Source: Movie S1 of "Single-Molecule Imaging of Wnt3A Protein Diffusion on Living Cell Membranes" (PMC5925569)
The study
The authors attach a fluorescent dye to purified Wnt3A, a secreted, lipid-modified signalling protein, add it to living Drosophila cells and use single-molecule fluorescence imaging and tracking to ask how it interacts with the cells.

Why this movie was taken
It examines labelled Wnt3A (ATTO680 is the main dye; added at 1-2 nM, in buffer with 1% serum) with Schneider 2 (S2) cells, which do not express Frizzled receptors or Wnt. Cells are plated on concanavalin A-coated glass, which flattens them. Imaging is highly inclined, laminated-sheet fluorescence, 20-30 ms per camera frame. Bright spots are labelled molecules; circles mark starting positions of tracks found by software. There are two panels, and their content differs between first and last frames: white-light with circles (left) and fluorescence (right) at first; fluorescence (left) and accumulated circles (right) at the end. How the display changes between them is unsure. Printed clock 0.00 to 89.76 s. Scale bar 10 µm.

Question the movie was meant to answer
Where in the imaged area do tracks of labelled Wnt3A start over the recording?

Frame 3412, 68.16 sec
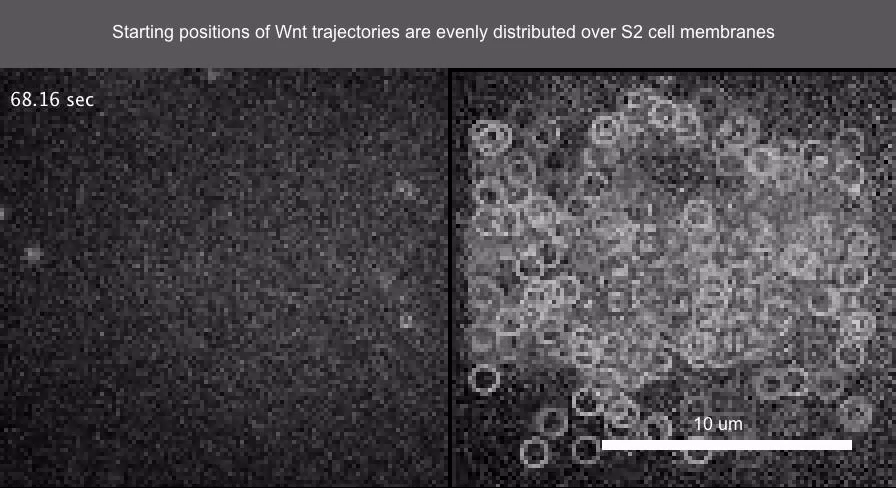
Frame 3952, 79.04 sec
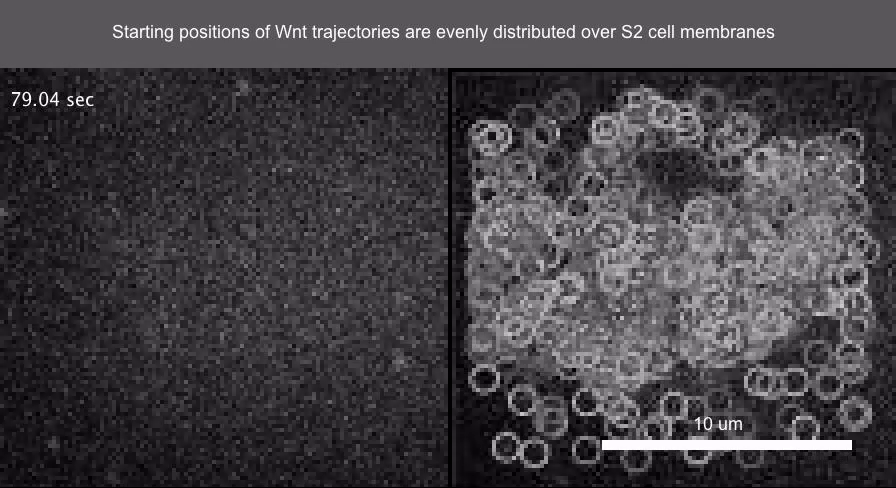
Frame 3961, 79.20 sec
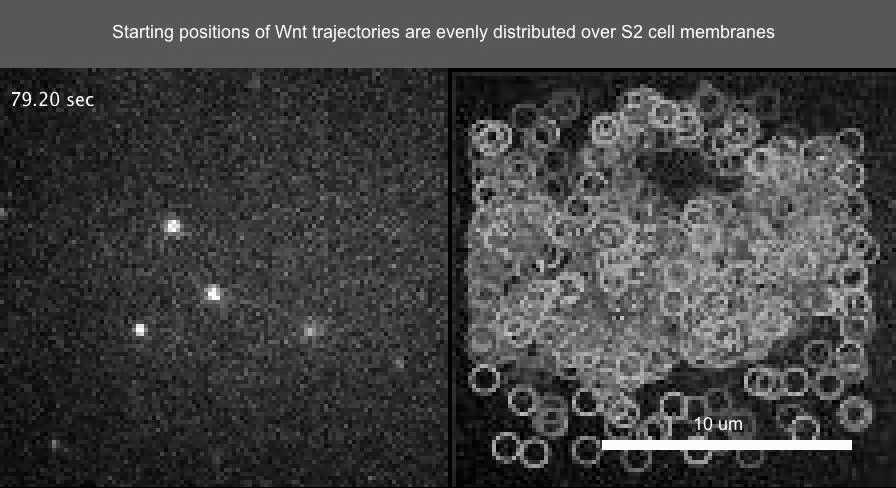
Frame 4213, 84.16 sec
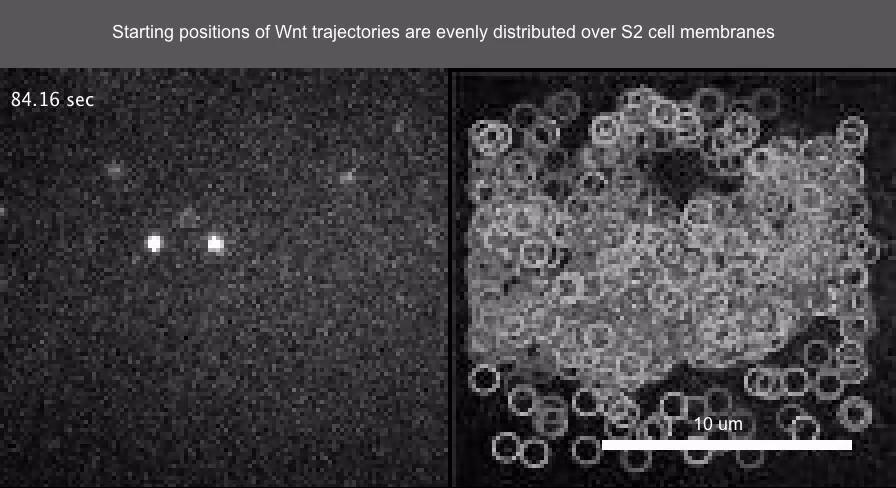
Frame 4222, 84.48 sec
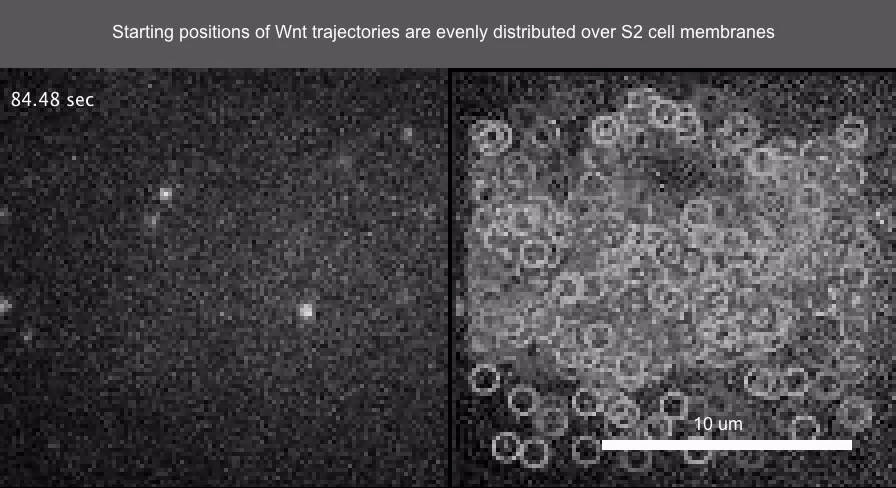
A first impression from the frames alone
Track starts stop at an oblique edge that reproduces the bent cell margin. Seen: the accumulated starts end at a sharp border with sparse circles beyond it. The border dips and then rises like the white-light margin, lying only about a ring radius to 1 µm outside it. The notes measured about 6 against about 1 fresh appearances per µm² on either side, and equally dim parts of the lamella are densely visited. Inference: capture of Wnt3A needs cell membrane or its glycans rather than coated glass, even without Frizzled. 'Evenly distributed' therefore holds for the flat lamella, not for the whole field. The map in effect outlines the cell in Wnt landings. Starts just outside the margin may reveal a very thin edge that white light misses, panel offset, or margin movement.

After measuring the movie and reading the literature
Wnt landings thin out at the cell's edge
In the one cell filmed, labelled Wnt3A molecules appear about three to four times more densely on the flattened cell than on the area beside it, where most of them stay still, so the landings trace the cell's outline; the paper's own figures already plot this.

Flattened S2 cells lack Frizzled, yet labelled Wnt3A appears on them. The first reader saw track starts end along a bent line like the cell margin in white light. I checked this in the raw fluorescence, without the drawn circles, in the one cell and one margin available.

Three tests this claim needs cannot be run from these files: cell-free coated glass, a membrane image during the recording, and a measured detection efficiency.

The edge is there. A step following the traced margin fits better than a flat, tilted or mirrored edge or illumination alone, and it occurs in all three thirds of the recording. Its size depends on counting. A simple rule gives 4.1-fold; linking spots into tracks gives 720 against 136, 560 against 130 or 446 against 121, that is 4.1, 3.3 or 2.8 per area as the linking radius grows. At equal background the inside is always denser, but after linking only 1.3-1.8-fold in the brightest band, where the outside pixels lie close to the edge. That counts against a clean, uniform step.

The two sides also differ in motion: 43 of 51 linked tracks outside are immobile, against 33 of 302 inside. My earlier pairwise figure was inflated, because outside tracks come from about 70 sites. Where cells lie on both sides (mmc5), counts are 410 and 385 and the step is 1.07 (0.93-1.23). No other movie shows labelled active Wnt3A at a cell-to-glass edge, so repetition is untested.

The best account is that membrane catches most Wnt3A and the spots beyond are stuck to glass. That they sit on glass is inferred; the supplement shows Wnt3A physisorbed on clean glass. What in the membrane catches it is untested. Wnt3a binds protein-free liposomes and Wnt3 interacts with heparan sulfate proteoglycans, so lipid and glycan routes both remain open.

The fitted edge lies about 0.6 µm beyond the white-light line, and 1.2-1.6 µm in one stretch. There it seems to recede late, but the counts are thin (27:5 against 94:51, p = 0.036, uncorrected), the neighbouring stretch moves a little too, and panel offset is not excluded.

The main finding is in the source paper. Figure 3a plots starts against the membrane outline with almost none beyond it; Figure 2d,e show the same for tracks; the text describes receptor-free membrane binding likened to PAINT. 'Evenly distributed' was said of the membrane, so nothing is contradicted. What remains is a rough ratio and a mobility contrast from one cell: useful controls, not new biology.

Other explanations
Illumination or detection efficiency making the whole edge: about 4%; smooth bell-shaped background, worse fit, but background is only a proxy and the brightest band shows a weak ratio. Counting bias (mobile molecules counted repeatedly): explains part of the size, 4.1 down to 2.8, not the existence of the step. The tracker's five-frame minimum: about 2%; raw detections show the edge, though the tracker or display sets the left and right limits of the circle map. Membrane also present beyond the line at low density: about 5%; mostly immobile spots speak against it. Offset of the edge: panel misregistration (about 25% for part; best rigid shift -3,+4 px, weak registration peak), thin membrane beyond the bright line or margin movement (about 50% for the bulge at x = 54-90).

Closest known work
Nearest: PMC5925569 (source, opened): Fig. 3a plots the same edge; left over are only a ratio and the mobility contrast, for one cell. PMC3882211 (passages opened): recombinant Wnt3a associates with protein-free liposomes; bulk assay, no cell edge. PMC6170473 (passages opened): PAINT with membrane dyes outlines E. coli; same principle, different probe. PMC7725503 (passages opened): Wnt3EGFP interacts with heparan sulfate proteoglycans in zebrafish; no edge. PMC6873803 (passages opened): acylation needed for Wnt3 binding in ordered domains (abstract); no landing map. PMC7371957, PMC6179999: abstracts only.

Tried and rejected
Threshold 8 gave 100,105 noise-dominated peaks with no edge. Flat, tilted, mirrored and illumination-only models fit worse. Brightness of the final circle panel drops near -0.75 to -1 µm but is blurred by rings and display scaling. Rigid panel shift improves the fit slightly, -2218.5 against -2223.0. Heat-inactivated control (mmc4): 135 detections in 249 frames, 93 of 98 followed ones static; a small isolated round cell, not usable for an edge map, but the mobility measure finds immobile spots there. BSA control (mmc3): 61 frames analysed, 1 of 96 detections recurs, as noise would. A longer combined script returned no output and was split. mmc5 was first counted without a background covariate (density falling to 8 per µm² at 5.6 µm right as the light falls off); a check replaces it.

